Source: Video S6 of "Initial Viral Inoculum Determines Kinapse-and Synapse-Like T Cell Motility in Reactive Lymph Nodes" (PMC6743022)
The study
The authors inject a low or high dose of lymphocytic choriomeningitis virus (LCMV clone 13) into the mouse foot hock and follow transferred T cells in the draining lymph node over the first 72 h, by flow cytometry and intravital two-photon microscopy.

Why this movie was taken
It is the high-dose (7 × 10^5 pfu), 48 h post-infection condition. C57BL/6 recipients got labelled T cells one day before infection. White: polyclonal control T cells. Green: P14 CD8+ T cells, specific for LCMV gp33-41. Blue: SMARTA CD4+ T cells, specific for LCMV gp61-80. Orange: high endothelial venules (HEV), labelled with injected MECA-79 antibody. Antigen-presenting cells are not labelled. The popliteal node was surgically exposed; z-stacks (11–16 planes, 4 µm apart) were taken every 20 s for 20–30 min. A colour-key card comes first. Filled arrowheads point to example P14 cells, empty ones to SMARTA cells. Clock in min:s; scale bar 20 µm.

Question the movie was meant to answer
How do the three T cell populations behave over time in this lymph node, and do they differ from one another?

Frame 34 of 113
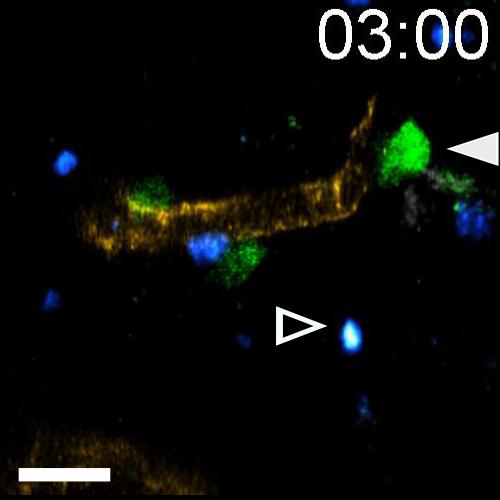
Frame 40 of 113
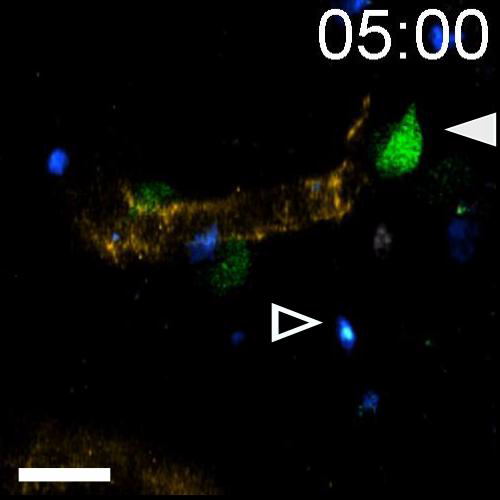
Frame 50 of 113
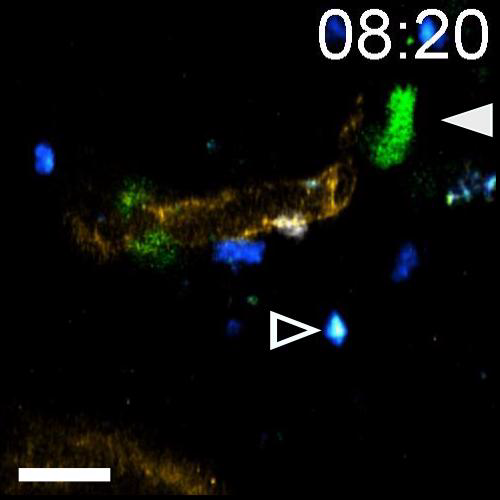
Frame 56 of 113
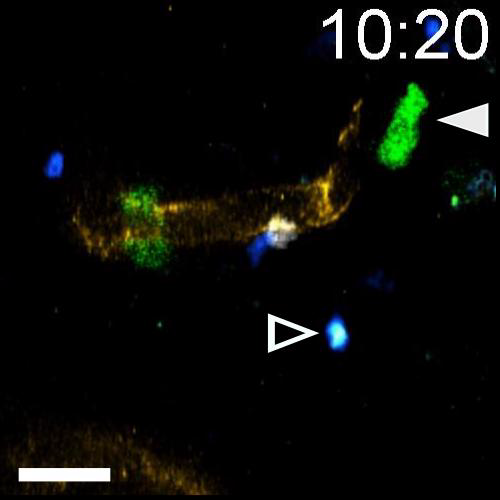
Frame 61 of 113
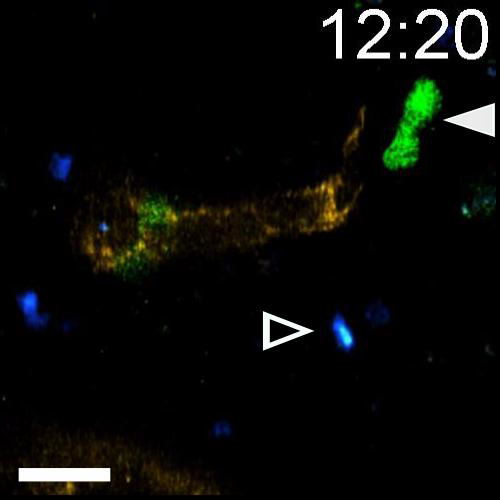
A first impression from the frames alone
A fixed, mixed-label mottled body that T cells visit may be an otherwise invisible phagocyte or presenting cell. Seen: a compact speck with P14-channel signal, later mixed with SMARTA-channel signal, stays in nearly the same place from the first image to the last. A SMARTA cell with a dark centre lies against it at about 2:40-5:00, and a control cell passes over the dim P14 haze beside it at 3:00-3:40. From about 8:20 a reticulated patch carrying both labels appears next to the speck and remains, at varying brightness, to 29:40. The earlier notes treat this only as a dim P14 cell with neighbours. Established: macrophages and dendritic cells can take up labelled T cell debris and can be autofluorescent, and LCMV infects such cells. Inference: this could be an unlabelled phagocyte or presenting cell revealed by ingested T cell material, and so a physical centre for the local visits. It could also be a dying T cell, autofluorescence, or several T cells overlapping in depth.

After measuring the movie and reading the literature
Fixed glowing body may be an autofluorescent macrophage
A speckled body that stays in place at the edge of an infected lymph node shows several T cell colours, as similar bodies do in an uninfected node, so it may be a naturally glowing macrophage rather than one that has eaten T cells, and only one T cell was measured lingering beside it.

The tests that would settle this, raw channels, single z planes, a macrophage marker and a node without labelled cells, are not available. What follows ranks explanations; it does not identify the cell.

A small bright speck sits beside a mottled patch at the right edge of this high-dose, 48 h node. It ends 2 um from where it began after almost 30 minutes, wandering over at most 7.5 um. My tracker always returns the brightest green point in its window, so '89 of 89 frames' is weak evidence by itself; the viewed frames support persistence.

The first description needs two corrections. The body carries about four times the red that P14 and SMARTA colours would give, so a third channel, control or vessel, contributes; yet the SMARTA share is absent in frames 25-32, and not every frame shows every colour. And the patch is not new at 8:20: Figure 4F separates a cyan body from the speck at 2:20. I withdraw an edge-pixel count from frames 25-26, which included the white arrowhead.

One SMARTA cell stays within 8 um for 10 of 81 distinct frames, 2:20-5:20. That is the 82nd percentile of random points: one event, no demonstrated attraction.

Resident bodies with excess red occur in 4 of 5 other movies opened and 9 of 11 bodies measured, including 3 of 3 in the uninfected node; S2's two bodies lack it. In S1 a P14 cell lies against one such body in 7 of 8 sampled frames, so lingering beside these bodies needs no infection. The authors call nonmotile white cells in S1 and S7 likely autofluorescent macrophages. The S7 cell matches the speck in red excess but not in P14 share.

I favour an autofluorescent resident macrophage at about 60%, down from my earlier 70%. The dim haze gives a similar red excess, 4.1, which weakens the measure or makes the haze part of the body. Ingested dye, about 22%, remains open because every node imaged received labelled cells, and stationary lymph-node macrophages do capture dead-cell fragments. Macrophages emit NAD(P)H and FAD signal under two-photon excitation, shown in skin and tumour.

So the reader's phagocyte is plausible, but its visibility need not come from eaten T cells, and a role as a centre for T cell visits is unsupported. The body is visible but unremarked in Figure 4F, and its likely class is already named in the source. Interest is low.

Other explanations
1) Phagocyte holding ingested T cell dye, about 22%. For: mottled, resident, changing colour mix. Against: no engulfment seen; similar bodies in the uninfected node, though cells may die there too.
2) T cells overlapping in depth, about 8%. For: a control cell overlaps the haze in frames 34-36. Against: mixed signal in the speck persists in later periods.
3) Dying T cell or free debris, about 7%. For: small, bright. Against: no dispersal over 29:40.
Separate functional claim: a hub that attracts T cells, about 2%. One stay in 1 body, within chance. By eye, in S1 a P14 cell lies against a similar body in 7 of 8 sampled frames and near it in the eighth; that supports lingering beside such bodies, but without infection, and chance was not tested there.

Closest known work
PMC6743022 (source; keyword passages, Figs 2-4, supplement opened): nearest. Same tissue and labels, nonmotile autofluorescent macrophages named in S1 and S7; what is left is only this unremarked body in S6. PMC7614509 (keyword passages opened): stationary lymph-node tingible body macrophages capture dead-cell fragments; differs by reporters, follicles, B cells. PMC8093439 (keyword passages opened): macrophage NAD(P)H and FAD autofluorescence under two-photon excitation; skin and tumour, not lymph node. PMC4431811 (abstract only): dye effects on lymphocyte imaging.

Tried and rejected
Hue-only filter for mixed signal: also flagged the arrowheaded SMARTA cell, so used only to find candidates. First drift script crashed, rerun. Edge-pixel count in frames 25-26 withdrawn, arrowhead not excluded. Patch area explained by room to the movie edge: r = 0.14, rho = 0.12, p = 0.30. Visit enrichment: not found; the threshold does detect the visible SMARTA stay. Eight near-repeat pairs, 75/76 to 89/90: second frame of each dropped from position and visit statistics, not from the spectra. My first report said four pairs; eight is correct.

